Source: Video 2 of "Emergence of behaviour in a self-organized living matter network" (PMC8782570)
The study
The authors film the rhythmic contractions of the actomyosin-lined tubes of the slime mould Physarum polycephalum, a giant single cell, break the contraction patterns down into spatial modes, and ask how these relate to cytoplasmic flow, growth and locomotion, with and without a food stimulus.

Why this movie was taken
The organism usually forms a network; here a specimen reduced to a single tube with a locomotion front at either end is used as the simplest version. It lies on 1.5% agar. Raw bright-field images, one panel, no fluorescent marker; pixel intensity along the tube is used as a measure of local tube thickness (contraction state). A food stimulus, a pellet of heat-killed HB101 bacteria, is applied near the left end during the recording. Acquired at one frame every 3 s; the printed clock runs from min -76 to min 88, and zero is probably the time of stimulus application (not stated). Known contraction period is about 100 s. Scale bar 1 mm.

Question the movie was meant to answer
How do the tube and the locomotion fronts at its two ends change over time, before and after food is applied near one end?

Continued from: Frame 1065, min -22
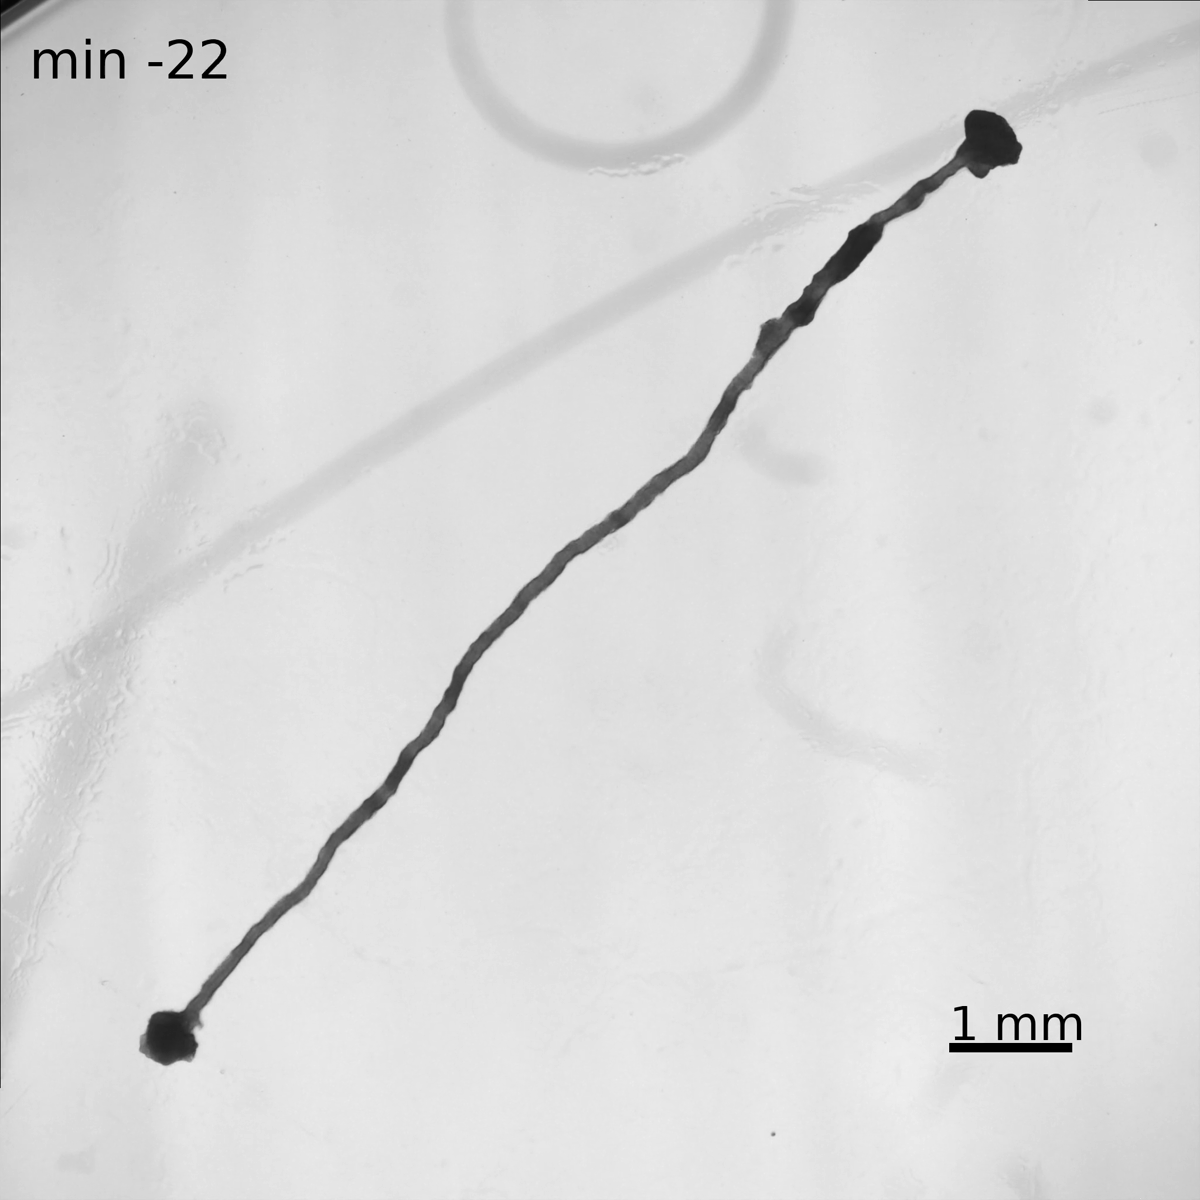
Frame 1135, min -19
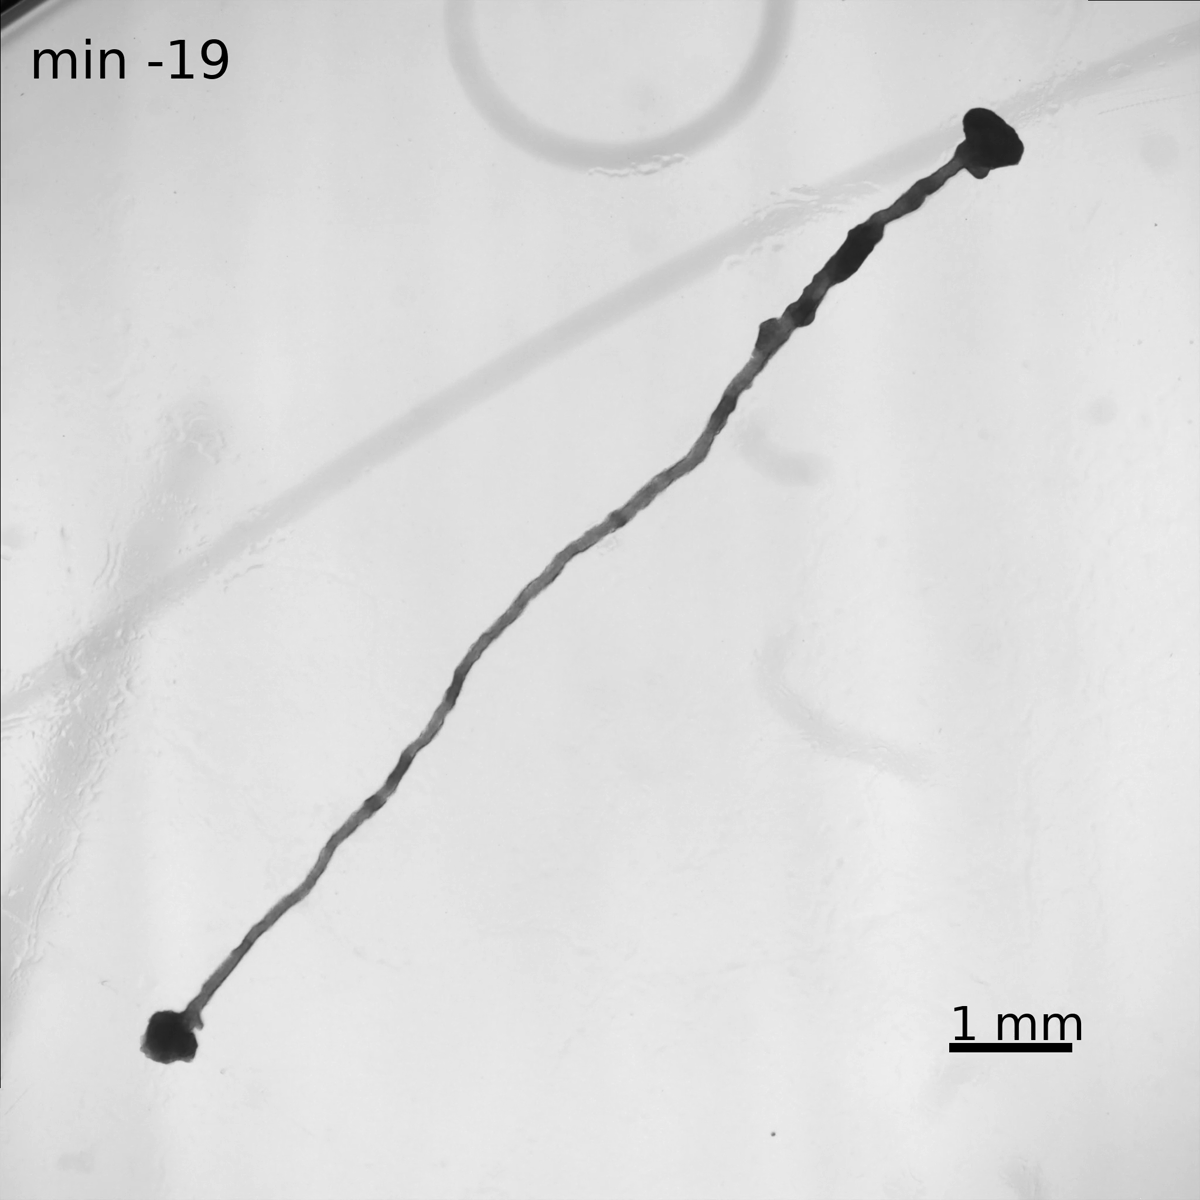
The cell ends this interval in a strong squeeze of its middle and left half, pressing endoplasm out of the tube and at least partly toward the right end. The long middle stretch pales briefly, refills to its widest, then narrows over about 1.5 minutes to its thinnest, palest state here. It thins almost together along its length, with no clear travelling constriction, which again suggests actomyosin contracting nearly in phase. A few short segments stay dense at fixed places, probably thicker or less contractile wall.

As the tube empties, the largest bulge behind the right cap is slightly fuller and the bud nearest the middle is darker and more prominent. That bud therefore still fills with each squeeze, although its average size has fallen over the past quarter of an hour.

The right cap ends slightly broader and smoother, as if incoming endoplasm has filled out its lobes, while the left cap hardly changes. This keeps the right end slightly ahead, but one stroke cannot show how much of that gain will last.

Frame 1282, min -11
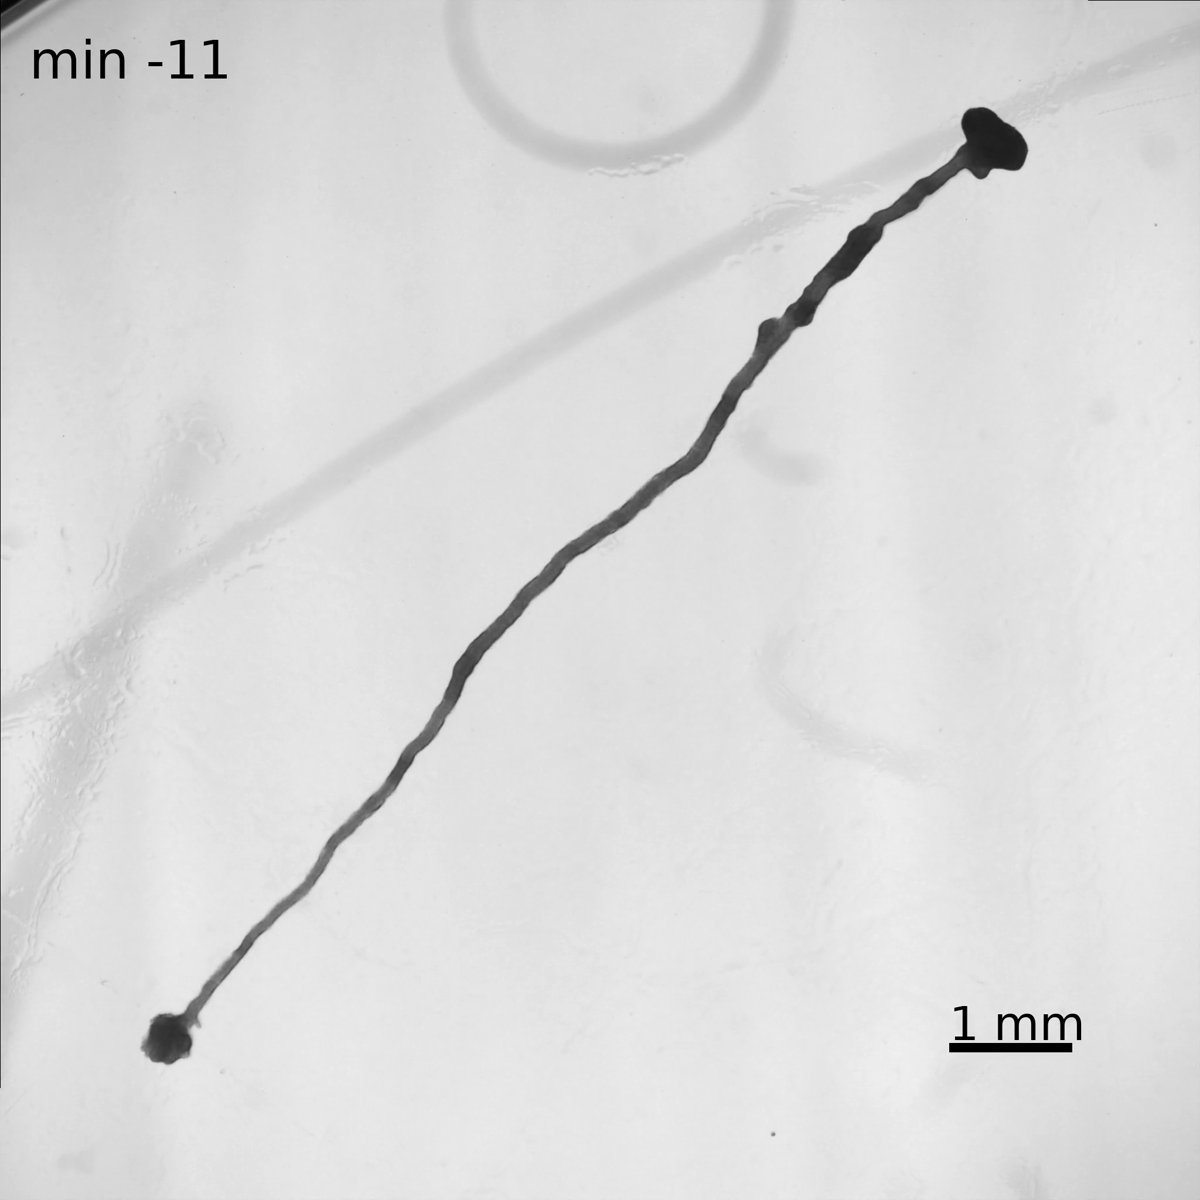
The cell is now contracting out of step along its length, squeezing endoplasm from its left end toward the middle. The tube beside the left cap is fullest around min -15, then narrows to its thinnest by min -13 and stays narrow. Meanwhile the middle stays slim until about min -13, then widens and darkens within little more than a minute. This corrects my view that the left half and middle contract nearly in phase: that coordination is not fixed. The left half now leads the right-hand stretch by very roughly 40 s of a cycle a little over two minutes long, and a phase lag like this can carry fluid directionally.

Net volume moves the same way. Over these eight minutes, several cycles, the left cap loses nearly a quarter of its content and turns paler, while the largest bulge behind the right cap also slims. The right cap gains about a sixth in area and more in density, spreading sideways into a smooth, thick crescent over 0.6 mm across. Its outer edge moves only a few hundredths of a millimetre, so it is being inflated more than extended. The right end has clearly pulled ahead before the probable stimulus.

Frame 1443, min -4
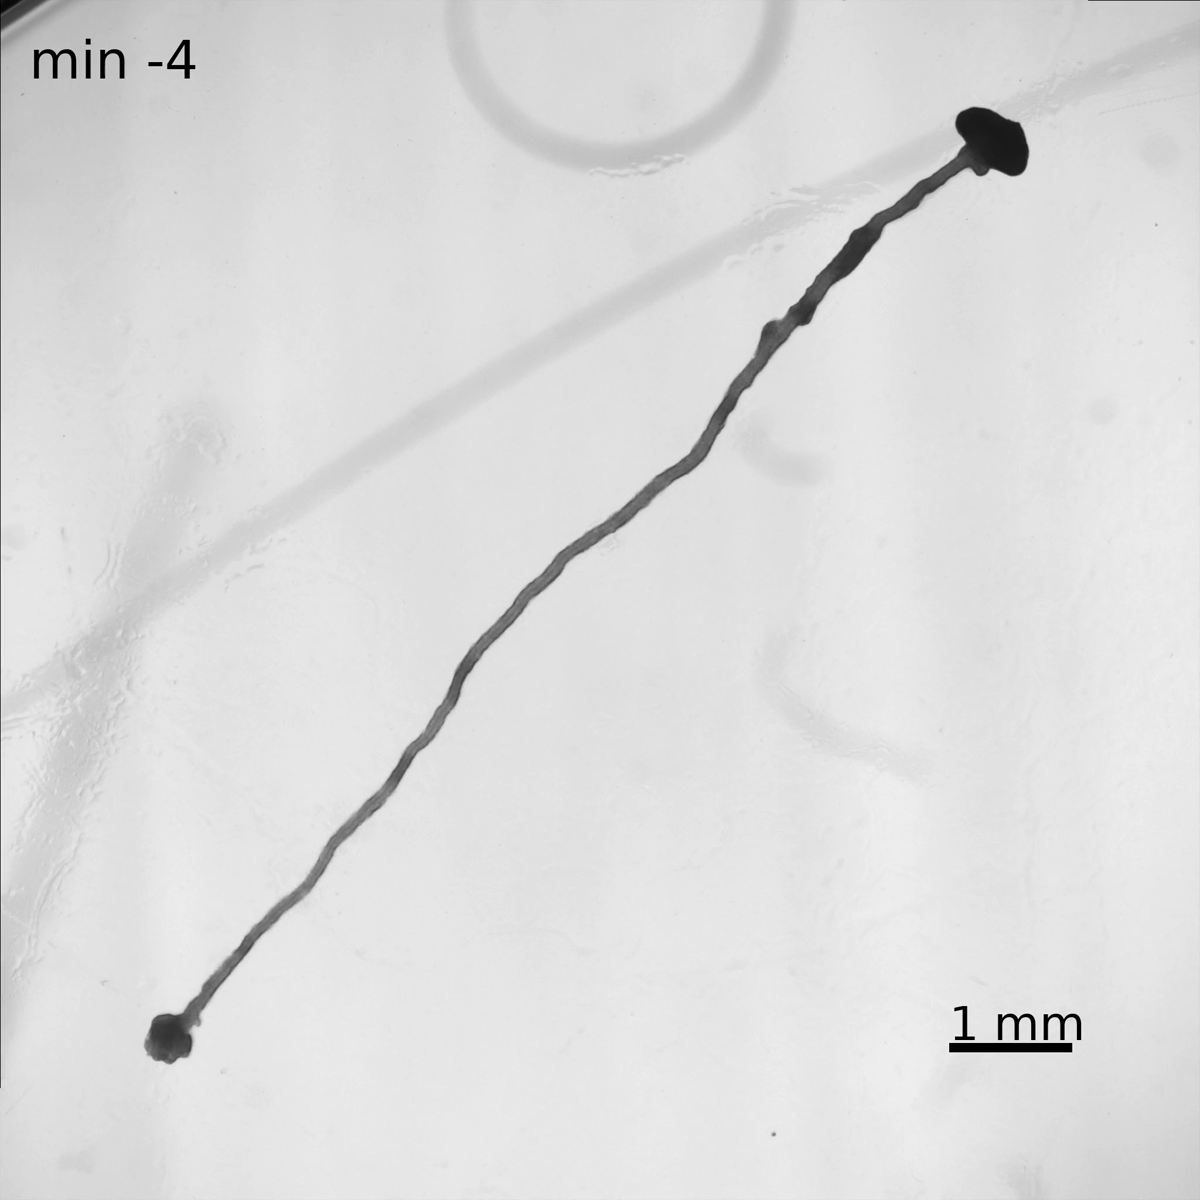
The cell is still shuttling endoplasm, and it ends this interval with its middle and the store behind the right cap squeezed together, probably pushing fluid into that cap. Both tube regions are full around min -5, then slim and pale within little more than a minute as the right cap broadens and its lobes round out. The cap also looks slightly smaller when the bulges are fullest, near min -9 and -5, so it fills and partly empties out of step with the tube. Part of its final gain is therefore contraction phase, and on average its growth is levelling off. The bulges here fill with the middle rather than against it, so the exchange between them that I described earlier is not a fixed pattern.

The left cap keeps draining over several cycles, ending smaller and paler with its outer edge drawn back a little. The cell is therefore strongly polarised toward the right end just before the probable stimulus, the right cap covering well over one and a half times the area of the left. That cap is a thick, smooth crescent about 0.65 mm wide rather than a thin, spreading fan, and the tube has not lengthened.

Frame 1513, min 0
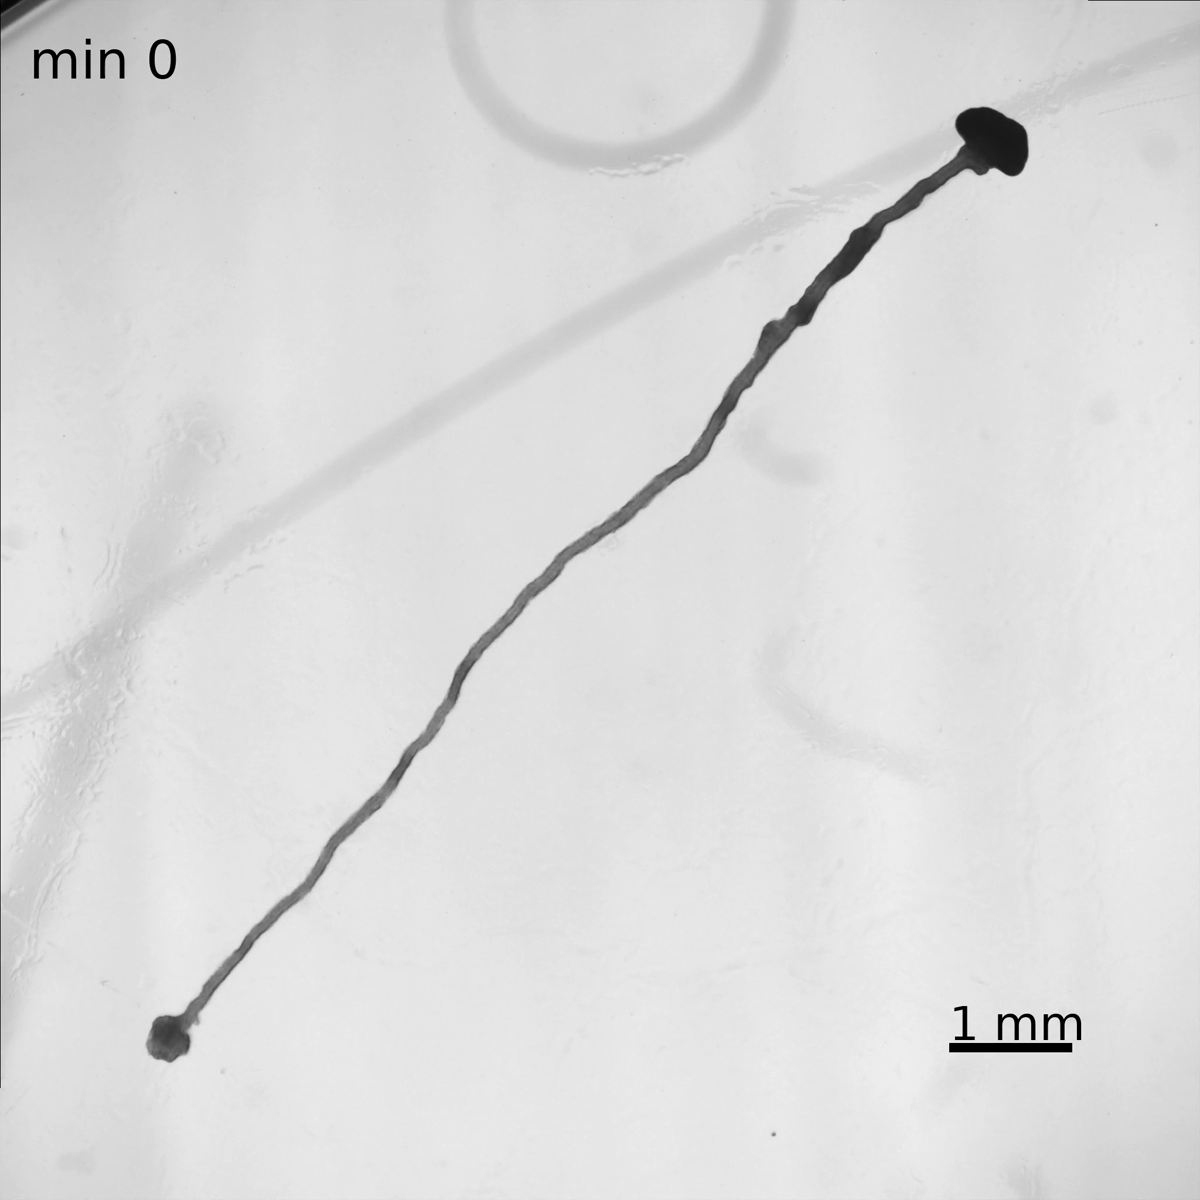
The cell completes about two contraction cycles here, and they return nearly all the endoplasm they move. The tube fills from its slim state, empties by about min -2, refills, and is squeezed slim again at min 0. Its slim phases lie about two minutes apart, slightly slower than the roughly 100 s known for this organism.

The left half, the middle and the store behind the right cap now fill and empty nearly together, within about 20 s of one another, and the right cap does the opposite. It is largest whenever the tube is slimmest and gives back much of that volume as the tube relaxes. With so little lag along the tube, each squeeze probably pushes endoplasm into the compliant right cap and lets it return, with no strong direction.

The interval begins and ends near the same slim phase, so the almost unchanged caps suggest little net delivery. The left cap is at most slightly paler. No food pellet or new growth is visible, so this remains the baseline: the right end holds more cytoplasm, but neither end is advancing.

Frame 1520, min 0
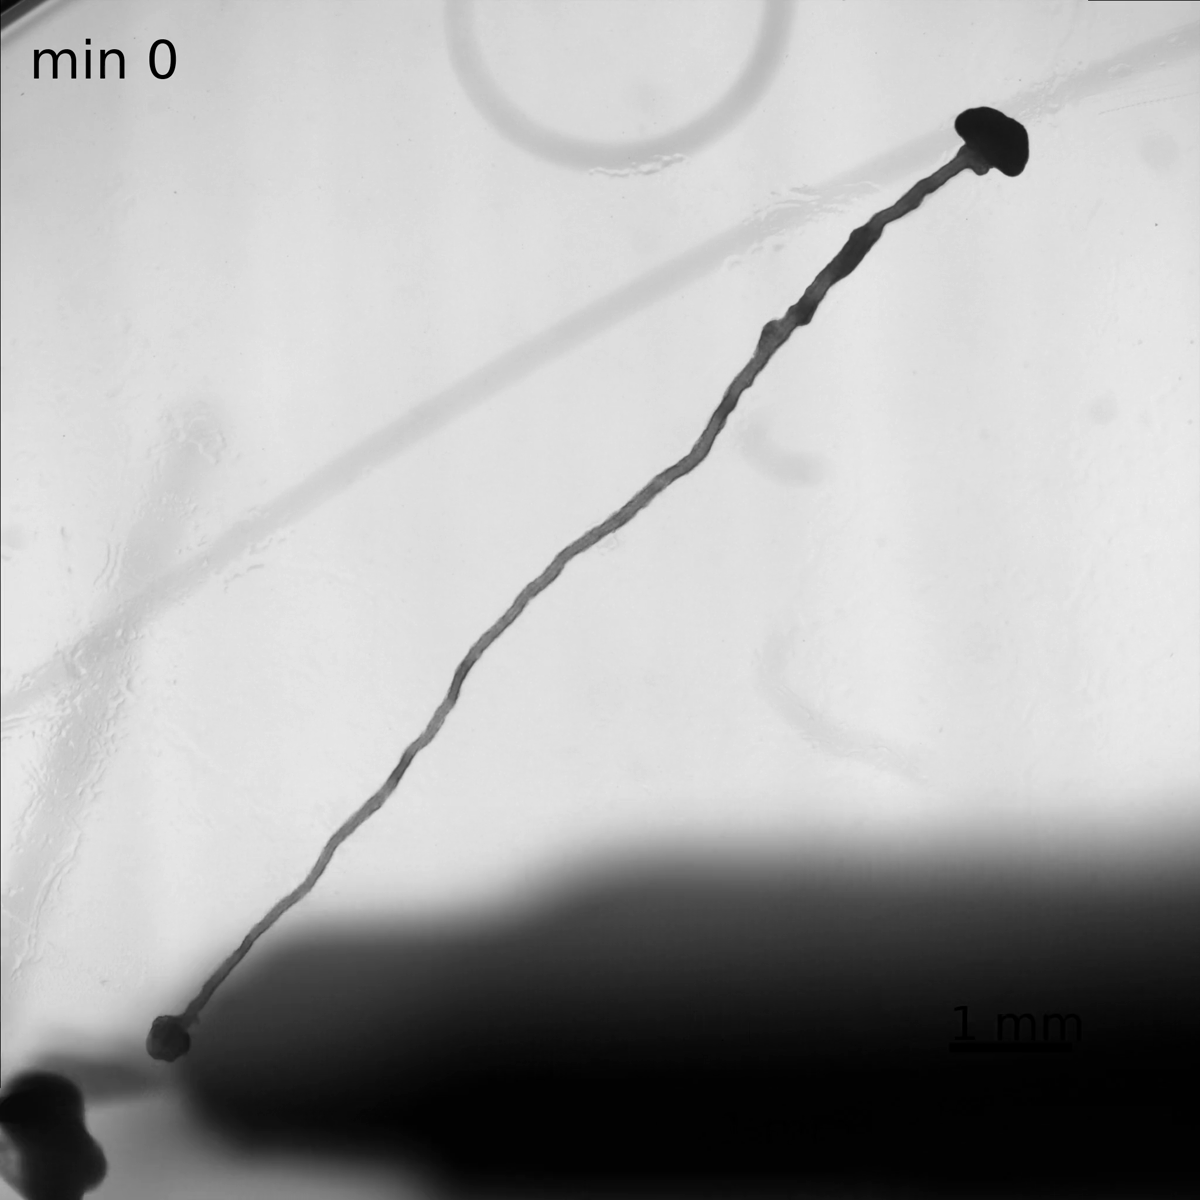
The cell has not yet visibly responded, but its surroundings are changing: food is apparently being delivered beside its left end. A dense, lobed body, probably the bacterial pellet, now lies somewhat under 1 mm beyond the left cap, and the broad blur is probably the out-of-focus tool placing it. This supports clock zero as the time of stimulation.

The tube keeps the same slim contraction state, and the caps and the store behind the right one are unchanged, so only a small part of a cycle has passed. The left cap's darker look is probably the tool's shadow, not filling.

Small soluble attractants would probably take minutes to diffuse this far through agar. In other Physarum work, attractants alter local contraction and soften the wall, and flow spreads the signal through the cell. The left end, so far the poorer one, is therefore expected to sense the food first. A lasting gain there over several cycles would indicate a response.

